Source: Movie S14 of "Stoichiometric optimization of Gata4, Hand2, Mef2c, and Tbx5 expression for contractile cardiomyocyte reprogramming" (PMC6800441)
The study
The authors use retroviruses to make mouse embryonic fibroblasts express the cardiac transcription factors Gata4 (G), Hand2 (H), Mef2c (M) and Tbx5 (T). They compare ways of delivering them, including single vectors carrying several factors joined by 2A peptides in different orders, and ask how far the cells become like cardiomyocytes.

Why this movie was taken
It is one of a set comparing three deliveries: M-G-T alone, M-G-T plus a separate Hand2 vector (M-G-T + H), and all four in one vector (M-G-T-H). This one is M-G-T + H. The cells are wild-type fibroblasts, kept in induction medium with Tgf-β inhibitors and filmed live 18 days after transduction with a 20X objective. It is a single greyscale transmitted-light view that looks like phase contrast; there is no fluorescent marker, so grey levels do not report any protein or calcium. No scale bar or clock is printed, and the frame interval is not stated; many frames are repeats.

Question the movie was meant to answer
Do any cells in this field move on their own, and if so, where and in what pattern over time?

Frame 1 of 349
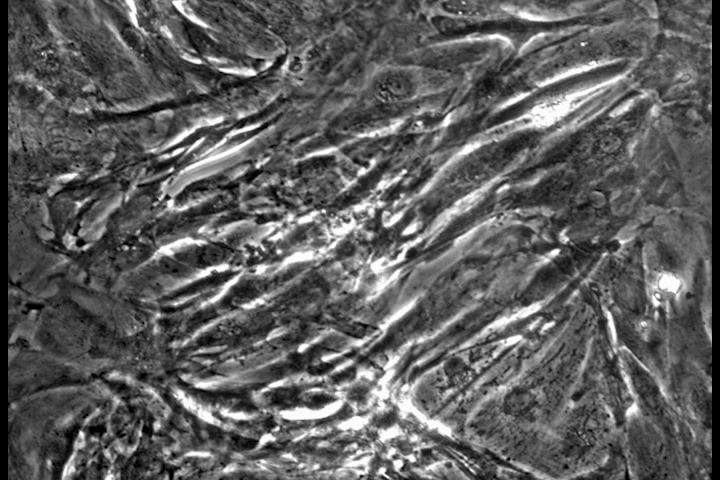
These embryonic fibroblasts have carried Gata4, Mef2c, Tbx5 and Hand2 for 18 days, and the question is whether any has rebuilt enough heart-muscle machinery to contract unprompted. In cardiomyocytes generally, a spontaneous depolarisation opens L-type calcium channels, the sarcoplasmic reticulum releases more calcium, myosin pulls on sarcomeric actin, and calcium is then pumped away so the cell relaxes; gap junctions can pass the beat to neighbours. Mef2c, Gata4 and Tbx5 help switch on these genes, and Hand2 arrives on a separate virus, so cells probably differ in factor dose. Blocking Tgf-β restrains the competing fibrotic, myofibroblast programme.

The culture is now a confluent, uneven sheet. Spindle-shaped cells lie packed in parallel through the centre, their thick or raised edges bright in phase contrast, while broad, thin cells with visible nuclei and straight fibres, probably stress fibres, spread around them. A rounded, refractile cell to one side may be dying or detached. Alignment would let neighbours pull along a common axis, but crowded fibroblasts align too, and I cannot resolve sarcomeres here. One still frame cannot show beating; repeated shortening and recoil at the same place would be the evidence, as opposed to slow crawling or drift.

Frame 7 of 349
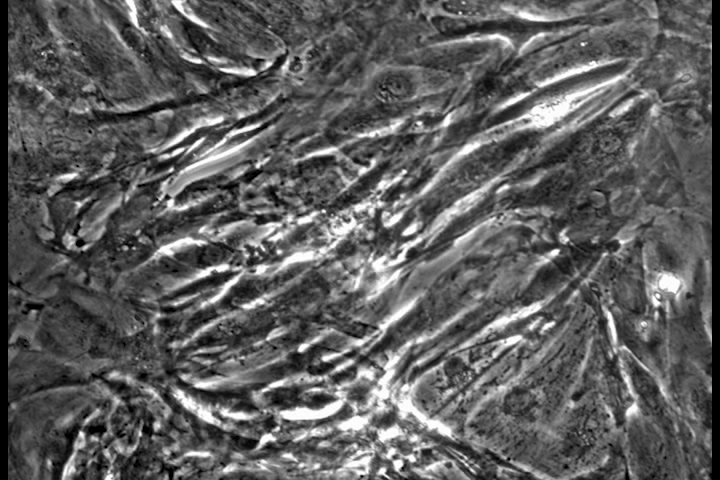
Reprogrammed cells are already moving on their own, in more than one place, within these first frames. The broad, textured cell just above the granular clump lets go: its middle, drawn along the bundle axis in the first image, slips back by about one pixel. Meanwhile cells in the middle of the bundle, on the far side of the clump, start to shorten, their two ends drawing toward each other, and the far end of the elongated cell beside the fan-shaped, fibre-bearing cell begins a slide along its own axis. The movements are tiny, and most of the sheet, including the rounded cell, keeps still.

One cell releases while others pull, so a knock to the dish or a drift of the stage cannot explain this. In cardiomyocytes, release follows when calcium is pumped back into stores and troponin–tropomyosin again blocks myosin, and pulling starts when calcium rises. That is probably what divides these cells, but calcium is not reported here. Two opposite movements do not yet make a beat; each cell must repeat its own.

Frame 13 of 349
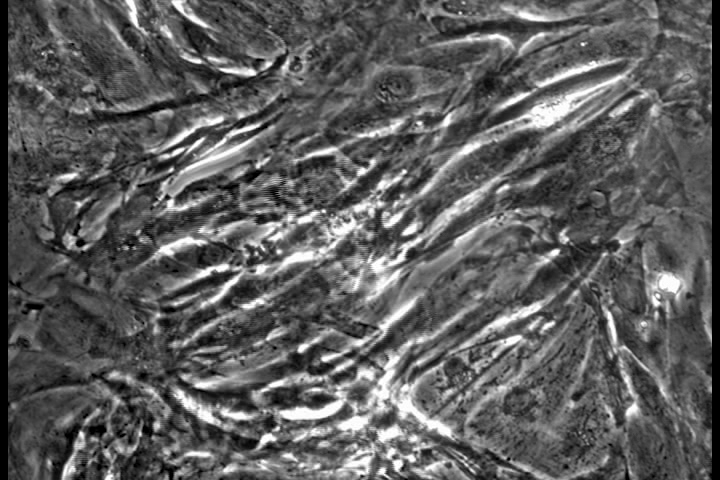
The cell above the granular clump contracts strongly, and by the end of the interval it is already letting go. Near frame 11 its middle is drawn along the bundle axis and its two halves come about three pixels closer, roughly three to four per cent of the stretch measured. Cells in the middle of the bundle are still partly shortened from their own pull, and the far end of the elongated cell beside the fan-shaped cell reaches the end of its slide. A broad, granular cell at the corner of the field, well away from the bundle, starts to shorten too.

At frame 13 the edges of the active cells split into fine combing. This frame interleaves the images before and after it, so combing marks cells that changed position between them, not their speed. It is strong above the clump and absent on the rounded cell, which makes a jolt to the dish unlikely.

Shortening with both halves drawing together fits myosin pulling on actin inside the cell, probably triggered by calcium. Several cells pull at about this time, but one movement each cannot show whether they are coupled or only neighbours with rhythms of their own.

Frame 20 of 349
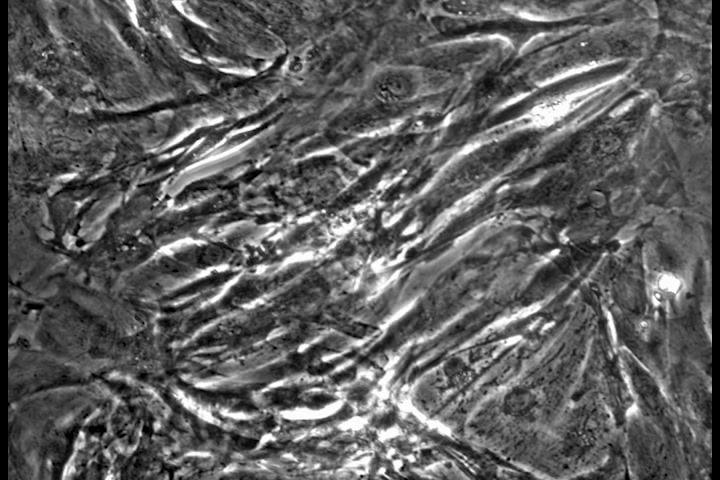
Contraction now shifts from the cell above the clump to its neighbours. As that cell returns to its resting place by frame 16, the spindle cells at the left end of the bundle shorten, their outer and inner ends approaching each other at frames 14–16, and they are back at rest by frame 20. This is a complete pull and recoil in two different cells, one just after the other. The cells in the middle of the bundle have also relaxed.

Away from the bundle, the broad granular cells at the corner of the field behave differently. Shortening appears first on the side nearer the bundle, around frame 14, and reaches the cells at the margin around frames 16–20, while the first part is already relaxing. A travelling order like this fits excitation passing from one part to the next, perhaps through gap junctions, better than simple dragging, which should move everything together. A stretch-triggered contraction could also produce it.

Recoil to the starting position is what calcium removal and elastic elements such as titin give in a cardiomyocyte. Crawling or stress-fibre tension would not normally reverse so completely.

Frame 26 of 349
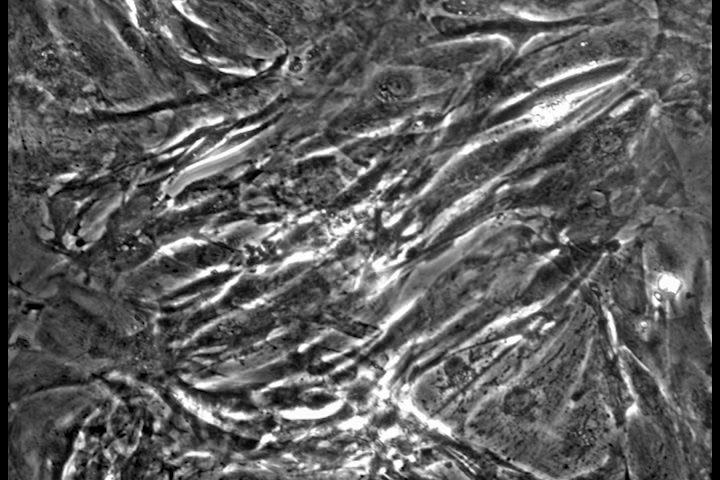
The cell above the granular clump contracts for a second time. Near frame 22 it draws along the same axis, to nearly the same place as near frame 11, and it is still partly shortened at frame 26. The cells in the middle of the bundle shorten again as well, their ends drawing about two pixels together. A relaxed interval separates each pull from the one before, so these are repeated contractions of the same cells rather than steady creeping.

The near and far ends of the elongated band beside the fan-shaped cell begin to slide in opposite directions at frame 26, so each end probably belongs to a different pulling cell, or is anchored differently. The spindle cells at the left end of the bundle stay slack after their own pull, and the corner cells finish relaxing.

Cells lying against one another are thus in different phases. In a well-coupled cardiac sheet, gap junctions would normally bring them into one beat. Here each cell or small group probably fires on its own, through a pacemaker current or a spontaneous calcium release, although mechanical tugging between neighbours could blur the boundaries.

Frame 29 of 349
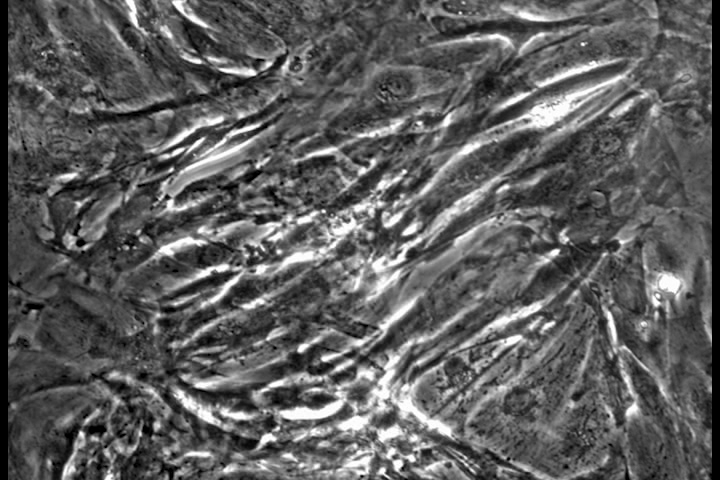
The cell above the clump lets go as the spindle cells at the left end of the bundle contract for the second time, the same order as one cycle earlier. By frame 29 the left-end cells have shortened by about one and a half pixels, and the cell above the clump is back at or slightly past its resting place. Part of that overshoot is probably the left-end cells pulling it their way. The combing in frame 28, where two successive images are interleaved, picks out these cells, and also a small group near the lower left edge of the sheet, which moves at the same time.

The mid-bundle cells are starting to relax, the far end of the elongated cell beside the fan-shaped cell reaches the end of its second slide, and the corner cells have recoiled fully. The rounded cell does not move.

Two contractions about 15 frames apart, at one place and with recoil between, are good evidence for spontaneous beating of the left-end cells. The cell above the clump has beaten about 11 frames apart, so the two are probably driven separately although they share a bundle.

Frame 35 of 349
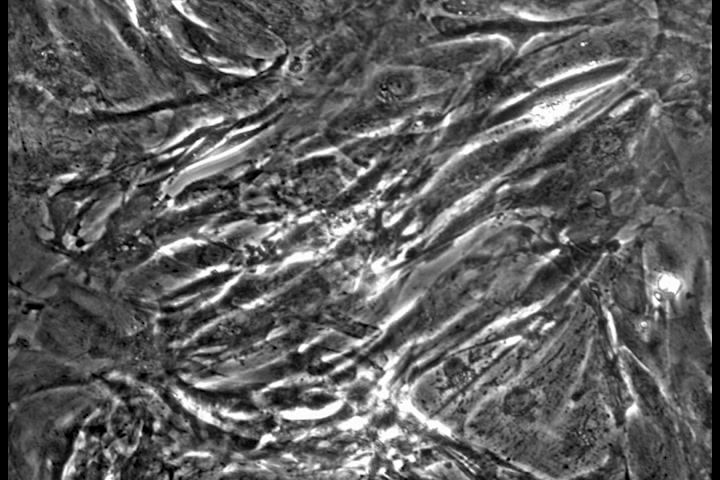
The two ends of the upper bundle exchange roles again. The left-end spindle cells recoil from their second contraction and are slack by frame 35, when the cell above the granular clump reaches its third contraction, drawing along the same axis as before. Its three pulls are about 11 to 13 frames apart.

The mid-bundle cells finish relaxing, and the elongated cell's far end slides back toward its resting place. The strip along the edge of the fan-shaped cell moves toward the bundle by about half a pixel, although the rest of that cell hardly shifts, so it is probably pulled by a neighbour. At the corner of the field, the side nearer the bundle starts to shorten again.

Relaxation and contraction go on together within a short distance, so no single wave of excitation controls this sheet. In a cardiomyocyte each rest would let SERCA refill the calcium store and the ion channels recover, and different rest lengths would give different rates. That is an inference from movement; neither calcium nor voltage is visible.

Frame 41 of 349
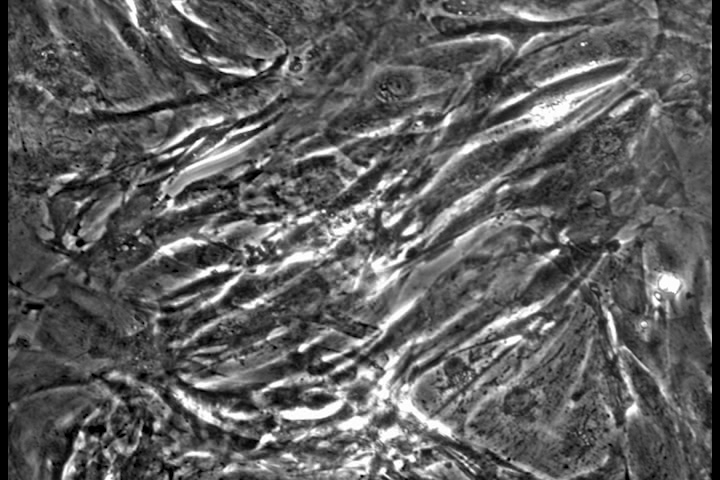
Several groups contract in this interval, each on its own schedule. The cell above the clump lets go by frame 37 and has partly shortened again at frame 41. The mid-bundle cells begin a third contraction, about 15 frames after the second. The near part of the elongated band beside the fan-shaped cell slides toward the bundle, while its far part is at or slightly beyond its resting place. The left-end spindle cells stay slack.

At the corner of the field, shortening again appears on the side nearer the bundle, around frame 37, and reaches the margin by frame 41. The order is the same as in the first passage, but the response at the margin is clearly weaker, about one pixel against one and a half. Marginal cells that had not recovered fully, with calcium stores or channels still refilling, could answer a second stimulus weakly; so could a weaker pull from next door.

Repetition in the same direction along the corner cells strengthens the case for conduction, either electrical through gap junctions or by stretch.

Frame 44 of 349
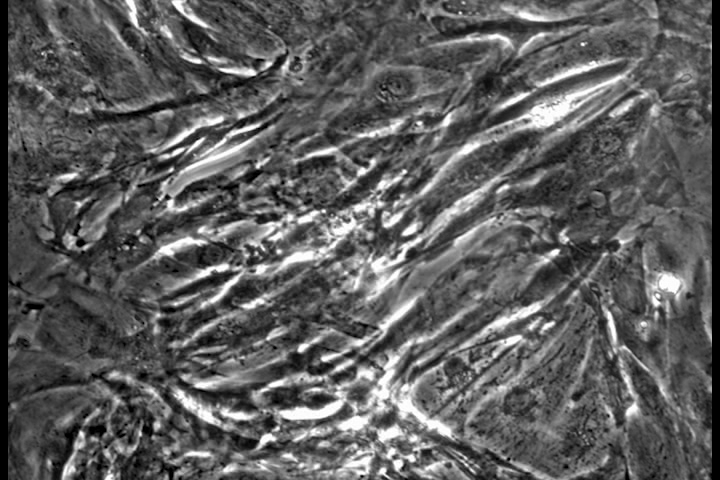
The spindle cells at the left end of the bundle begin their third contraction, again about 15 frames after the last. This time the cell above the clump is still shortened, so the two pull at once instead of in turn. A faster rhythm drifting past a slower one would do this, and two cells driven by a single wave would not, so they are probably two independent beaters.

The mid-bundle cells and the near part of the elongated band beside the fan-shaped cell hold most of their shortening, and the corner cells are already relaxing. A narrow cell along the other side of the fan-shaped cell shifts too, for the third time, at intervals of about 20 frames. The combing in frame 43, where two images are interleaved, is strongest above the clump and weaker at the lower left edge; the rounded cell shows none.

The left-end cells' regular spacing is a property of those cells: new images arrive every two to four frames, far more often than they beat.

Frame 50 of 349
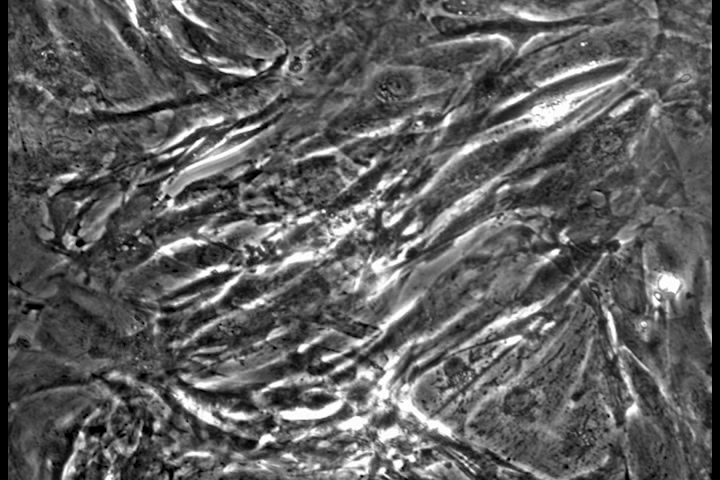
Most of the active cells relax together by chance, giving the quietest moment so far. The left-end spindle cells are at the height of their third contraction at frame 46, about 1.2 pixels of shortening, and have largely recoiled by frame 50. The cell above the granular clump is already back at its resting place. The mid-bundle cells and the near part of the elongated band beside the fan-shaped cell return to theirs, and the corner cells remain slack.

This is real relaxation: new images keep arriving, and the cells settle close to the positions they held between earlier pulls. In a cardiomyocyte it would be diastole, with calcium low and troponin–tropomyosin keeping myosin off actin. A return to the same place after each of three contractions leaves little room for crawling or slow, one-way tension.

The quiet is probably a coincidence of separate rhythms rather than a shared pause, because the groups entered it one after another and from different phases.

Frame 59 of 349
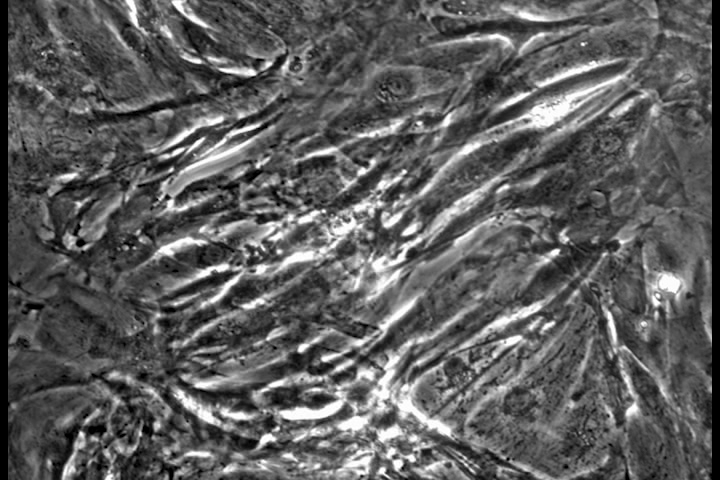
The cells leave their shared rest one group at a time. First the far end of the elongated cell beside the fan-shaped cell slides strongly along its axis at frame 52 and returns by frame 59. The cell above the granular clump follows, shortening from frame 56 and reaching about two pixels at frame 59. By then the mid-bundle cells have contracted to the same degree, their ends drawn together, and the nearer corner cell has begun to shorten. The left-end spindle cells are still slack.

The cell above the clump has paused a little longer than before: its last full pull ended near frame 44. Irregular spacing like this is common in immature cardiomyocytes, where spontaneous calcium release and pacemaker currents are unsteady, but a pull that falls between images could also be missed.

The elongated cell's far end has moved at about frames 11, 29 and 52, so its intervals are longer than those of any bundle cell. Neighbouring cells with such different intervals are unlikely to be coupled one to one.

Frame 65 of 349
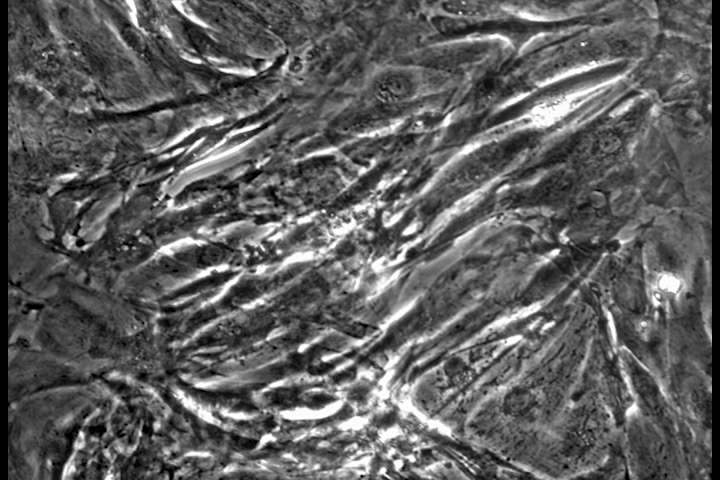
The contraction now runs through the left end of the bundle and through the corner cells, while the cells that pulled just before let go. The left-end spindle cells shorten for the fourth time at frames 61–65, again about 15 frames after the last. The cell above the clump is slack, and the mid-bundle cells are recoiling.

At the corner of the field the nearer side shortens first, at frame 61. By frame 65 the cells at the margin follow with a strong pull of about 1.7 pixels, while the nearer side has mostly relaxed. The marginal pull is strong again after the weak one before it. Strong, weak, strong suggests alternation: perhaps marginal cells need more than one cycle of their neighbour to restore calcium or channel readiness, much like the partial block or alternans seen in poorly coupled heart tissue. Three passages are few, and mechanical effects could mimic this.

The narrow cell beside the fan-shaped cell shifts once more, and the rounded cell remains still.

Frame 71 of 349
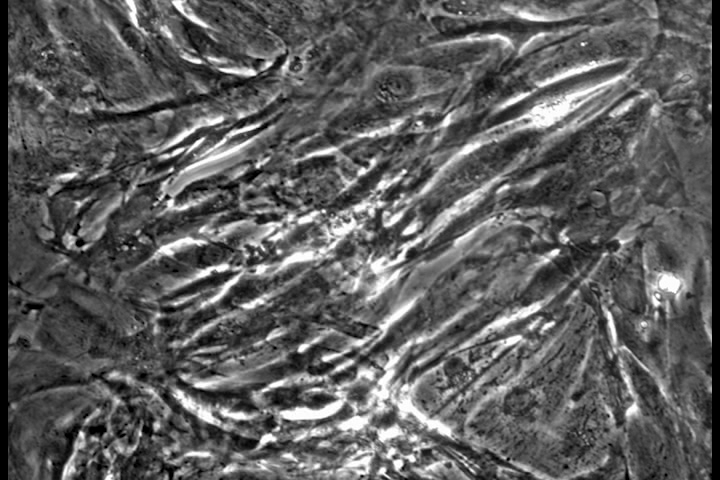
The cell above the granular clump contracts again, shortening by nearly two pixels at frame 67 and remaining drawn in at frame 71, with the left-end spindle cells and mid-bundle cells both relaxed. The near part of the elongated band beside the fan-shaped cell slides toward the bundle at frame 71, about 15 frames after its last, smaller slide, and its far part is slack. The corner cells reach full shortening at frame 67 and start to recoil.

Each group's pull ends in a return to its usual position, so activity in the patch has not stopped or drifted. Movement still under-reports force: cells packed this tightly and held at their ends by adhesions could pull almost isometrically, with myosin raising tension but shortening the cell too little to see. Cells that look passive here, such as the broad ones with straight fibres, may therefore not be wholly inactive. A calcium or force measurement would be needed to tell.

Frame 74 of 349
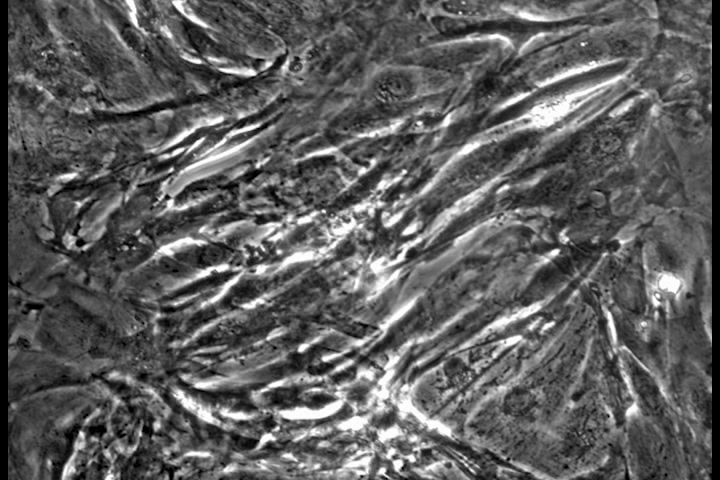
The movement caught here is mainly a relaxation. The cell above the granular clump, drawn in at frame 71, has slipped back almost to rest by frame 74, and the near part of the elongated band beside the fan-shaped cell starts to return. The mid-bundle, left-end and corner cells are close to their resting places. Combing at frame 73, an interleaved frame, marks the cells above the clump and in the middle of the bundle as those that changed position between the two images.

This release is a counterpart to the same cell's earlier pulls. Its middle moves back along the axis it was drawn along, to the position it held between contractions. In a cardiomyocyte, such a return follows removal of calcium by SERCA and sodium–calcium exchange, after which titin and attached neighbours restore length. Elastic neighbours alone could do the restoring, provided that the myosin pull has ended.

The edge of the fan-shaped cell moves a little, probably tugged; the rounded cell does not.

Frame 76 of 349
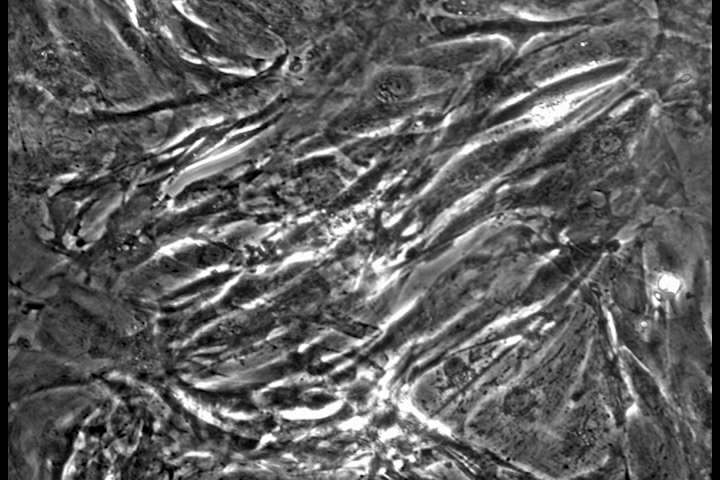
Several groups contract within these two frames, one of the widest movements so far. The mid-bundle cells draw their ends together by about 1.7 pixels. The far end of the elongated cell beside the fan-shaped cell slides strongly along its axis, carrying the near part with it, just as that part was returning from its own pull. The cell above the granular clump begins to shorten again, and so do the left-end spindle cells. The corner cells stay slack.

The breadth does not require one signal. These groups have pulled at different intervals throughout, about 11 frames for the cell above the clump, 15 for the left end, 17 for the middle and over 20 for the elongated cell's far end, so their pulls must sometimes fall together. Electrical coupling would be a better explanation if they stayed in step afterwards.

The elongated band also shows how force crosses borders: the near part moves backward past its resting place while its neighbour pulls, so some displacement is passive drag.

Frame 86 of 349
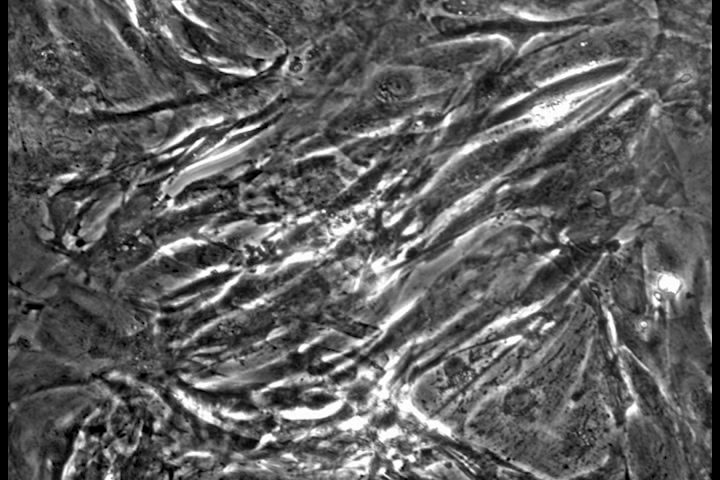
The groups that contracted together fall out of step, which argues against a shared trigger. The left-end spindle cells hold a weaker fifth contraction through frames 80–82 and are slack by frame 86. The cell above the granular clump releases by frame 82 and is shortening again at frame 86. The mid-bundle cells relax, the far end of the elongated cell completes its slide and returns, and the near part begins another pull of its own.

The corner cells repeat their passage. The nearer side shortens at frame 80 and the margin follows at frame 82, weakly, at about one pixel. The marginal responses so far run strong, weak, strong, weak, while the nearer side shortens by about the same amount each time. That fits marginal cells recovering fully only on every second cycle, although I cannot see calcium or voltage to confirm it.

The patchwork suits a culture where cells carry different doses of the factors. In earlier work, separate vectors left many cells without the full set (PMC6482135). Movement cannot show which cells here have it.

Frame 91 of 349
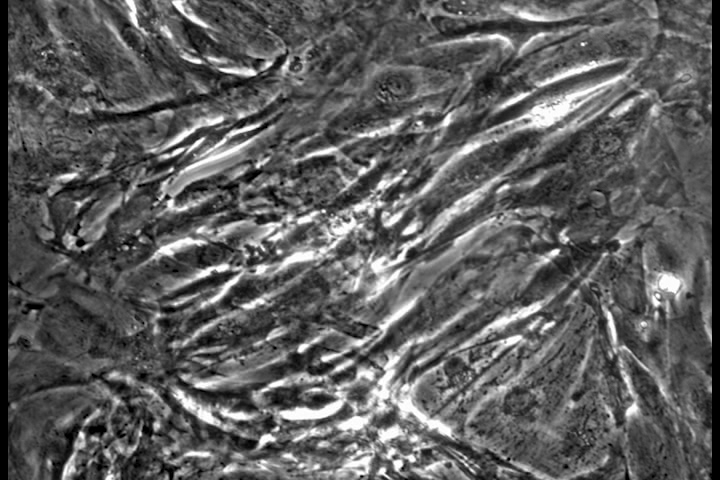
The cell above the granular clump completes a strong contraction and lets go, and the left-end spindle cells take over. The first is fully shortened at frame 89, by about 2.2 pixels, and back at rest by frame 91, when the left-end cells have begun their sixth contraction. The same handover has appeared several times. It probably does not mean that one cell excites the next, because at other times the two have pulled together or the delay has changed.

The near part of the elongated band beside the fan-shaped cell also reaches its full slide at frame 89 and returns by frame 91. The mid-bundle and corner cells are close to rest, and the broad cells with straight fibres and the rounded cell hardly move.

Pulling and recoil each take only one or two images, quick compared with the rests of some neighbours. That is how a calcium-triggered contraction followed by active calcium removal would look in a cardiomyocyte; whether these cells have ordered sarcomeres cannot be seen.

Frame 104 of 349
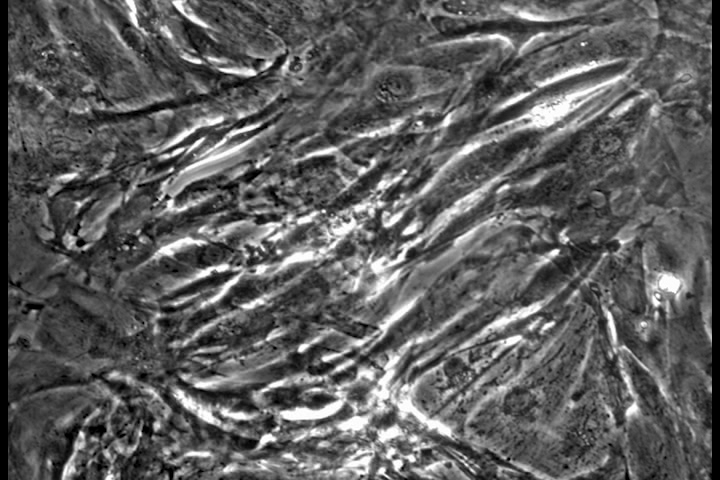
Every active group goes through part of its cycle in this interval. The mid-bundle cells contract at frames 95–97, with their ends drawn two pixels together, and relax by frame 101. The cell above the granular clump contracts near frame 97, about 8 frames after its last pull, and recoils by frame 101. The left-end spindle cells relax by frame 97 and start to shorten again at frame 104. The near part of the elongated band beside the fan-shaped cell reaches a full slide at frame 104, while its far part rests for unusually long.

At the corner of the field, shortening starts at frame 101 on the side nearer the bundle and has reached the margin by frame 104. This fifth passage takes the same direction as the others, so the nearer cell probably leads consistently, as a faster pacemaker would.

The granular clump itself and the spindle cells directly below it move little. Contraction is therefore not a general feature of the bundle; active cells lie beside cells that are quiet, or pulling too weakly to shorten.

